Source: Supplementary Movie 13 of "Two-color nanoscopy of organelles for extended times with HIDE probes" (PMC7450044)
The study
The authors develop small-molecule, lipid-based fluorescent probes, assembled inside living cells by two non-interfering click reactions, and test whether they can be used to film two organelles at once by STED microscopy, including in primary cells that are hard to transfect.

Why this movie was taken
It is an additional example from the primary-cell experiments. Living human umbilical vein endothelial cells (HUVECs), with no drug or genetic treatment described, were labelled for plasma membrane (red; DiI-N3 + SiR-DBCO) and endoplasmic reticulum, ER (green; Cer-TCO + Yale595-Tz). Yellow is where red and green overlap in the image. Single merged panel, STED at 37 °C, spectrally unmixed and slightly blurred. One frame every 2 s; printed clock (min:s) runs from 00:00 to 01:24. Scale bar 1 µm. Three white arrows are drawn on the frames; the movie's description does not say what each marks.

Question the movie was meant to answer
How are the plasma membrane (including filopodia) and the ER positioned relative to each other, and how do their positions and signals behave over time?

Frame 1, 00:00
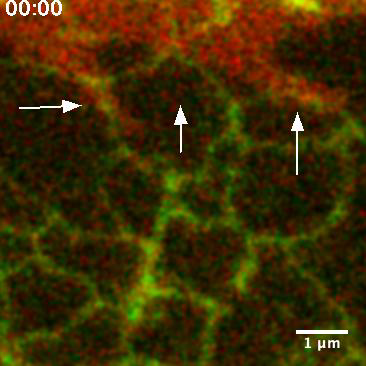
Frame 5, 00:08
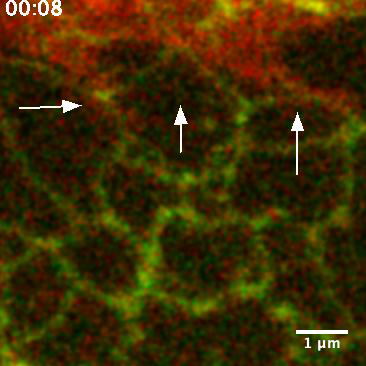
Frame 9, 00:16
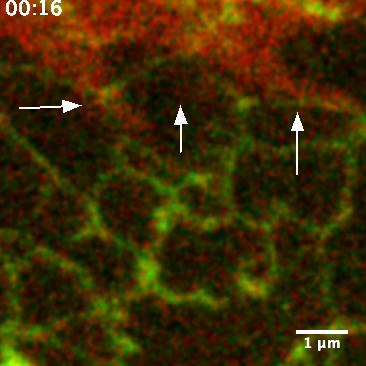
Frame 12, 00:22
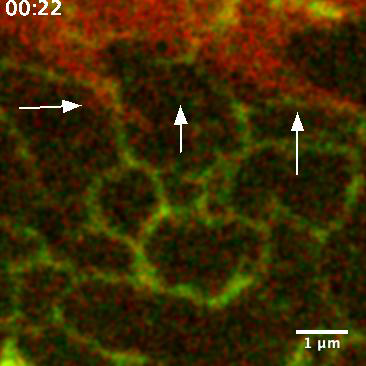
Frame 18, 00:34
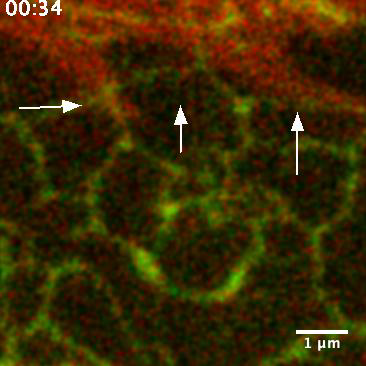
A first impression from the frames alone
An ER junction near the right filopodium stays almost fixed while the network rewires. Seen: a junction, often with a small bright node, recurs at nearly the same place from 00:00 to about 01:20, moving by roughly 0.2–0.3 µm by eye. Junctions deeper in the cell split, shift or vanish within seconds. A notably straight tubule running inward of and roughly parallel to the right filopodium is also long-lived, dimming late. Established: ER can be held by tethers to its own plasma membrane or along stable microtubules. Inference: this junction is a better candidate anchor than the left filopodium junction, which relocates. The notes follow the arch and border tubule but not this junction.

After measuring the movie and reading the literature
A long-lived ER junction, but not specially anchored
In one filmed cell, a branch point of the internal membrane network near a neighbouring cell's edge lasts nearly the whole 84-second film, but it wobbles about as much as other long-lived branch points deeper in the cell, so nothing shows that the edge holds it in place.

The endoplasmic reticulum (ER) of this endothelial cell is a net of tubules joined at three-way junctions. The first reader picked one junction beside a neighbouring cell's right filopodium, called it almost fixed, and proposed an anchor.

What would prove an anchor, a tether reporter or a microtubule marker, is absent from the movie. The reader's own refutation test, whether this junction moves less than junctions far from the filopodia, could be run, and it came out against the anchor.

The junction is real. A bright node with three arms is visible in most green frames, and a detector finds a branch point within 230 nm of one spot in 43 of 43 frames. The straight tubule inward of the filopodium is also real, with a lateral spread of 28-56 nm.

It is not unusually still. Its RMS spread is 117 nm and it wanders over 378 by 216 nm. Among tracks lasting at least 60 s it ranks 7th of 8 or 9th of 11 for RMS, where 1 is steadiest; most of the others lie over 1.5 um from the neighbour. At a 20-second lag it moves 177 nm, against 108-142 nm for five comparison junctions.

Some measurements favour the reader. In frames 9-26 it was steadier than three of the five comparisons. It is the clearest single Y from start to near the end. Frame-to-frame steps grow with distance from the neighbour (rho 0.34-0.40), but less so once a saturated blob is left out (rho 0.21-0.25, p 0.05-0.10), and not in Movies 12 or 10. Lifetime shows no gradient in this movie or those two.

There is no sign of a plasma membrane anchor. Junction and red edge drift together (smoothed r 0.85), yet r is 0.01 after detrending, and the node carries no extra red.

The best account, about 80% likely, is an ordinary persistent junction of the kind Lunapark is known to stabilise. The cause is untested here, and the statement covers one junction in one cell. The steadier inner-end junction and straight tubule would be better places to look for a cytoskeletal hold.

The source paper reports persistent filopodium-ER proximity in 13 of 15 HUVECs and counts three such interactions in this movie, none when a channel is flipped. In the text and figures examined it tracks no junctions. Truly anchored ER-plasma membrane contacts are known at focal adhesions and enriched at cell-cell contacts, but this movie does not show one. The finding is a correct sighting with an overstated contrast.

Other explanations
1) Tether to its own plasma membrane beside the right filopodium (about 8%). For: the node stays 0.58-0.79 um (vertical gap) from the red edge throughout; both drift up, 156 and 186 nm; smoothed correlation 0.85, raw 0.68. Against: 0.01 after linear detrending, -0.20 frame to frame; two deep junctions correlate better after detrending (0.65, 0.71); the whole green image shifts about 50 nm along the same axis, which accounts for only part of the shared drift; red at the node is 56-103, about what deep ER of the same brightness has (81 at green 100). Light microscopy cannot show a contact gap below the node.
2) Microtubule or other cytoskeletal hold (about 10%). For: the straight tubule is steady and the inner-end junction on it is steadier than the target (50 against 119 nm RMS, frames 9-43). Against: nothing labelled; steady junctions also occur elsewhere.
3) Tracking artefact (about 2%). Against: visible by eye. Selection is real: chosen by eye among about 29 detections per frame.

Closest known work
Nearest opened: PMC7450044 (source; passages read), same movie, long-lived filopodium-ER proximity; no junction tracking. PMC6588657 (opened in part): Lunapark stabilises three-way junctions, citing Chen 2015; same kind of object, other cells, no filopodia. PMC8355327 (opened in part): ER junctions oscillate and branch angles imply outside attachments; Vero and MRC5 cells. PMC10917420 (opened in part): VAPA-dependent ER-PM contacts, about 400 nm/min, over 10 min, at focal adhesions; uses a real tether reporter. PMC10723409 (opened in part): TMEM24/C2CD2 ER-PM junctions enriched at cell-cell contacts in HEK293; nearest mechanism, but patches, not tubule branch points. Abstract only: PMC6739345, PMC5021524, PMC4033215, PMC5100027. Left as new: only the mobility numbers for one junction, no new phenomenon.

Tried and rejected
Tracking at two link distances: same conclusion. Lifetime against distance: none. RMS against distance: p 0.06-0.07, weaker without the blob. Step against distance: significant at first, weaker without the blob, absent in Movies 12 and 10. In HeLa Movie 7 lifetime rises (rho 0.14, p<0.001) and RMS falls (rho -0.12, p 0.03) with distance, opposite to the anchor idea, but its red is the same cell's membrane, so it is only a check that long-lived junctions are common. Co-motion with the edge: lost on detrending. Red enrichment at the node: none. Whole-frame drift about 50 nm: too small to create or hide the result; narrow-strip registration gave implausible 16-30 px shifts along stripes and was discarded. Positive control: the same tracker sees the left arch junction drift about 0.5 um and be lost. Green fades mildly, 45 to 40; no repeated frames. RMS depends on linking (mid-left site 70 nm in a check, 95 nm).

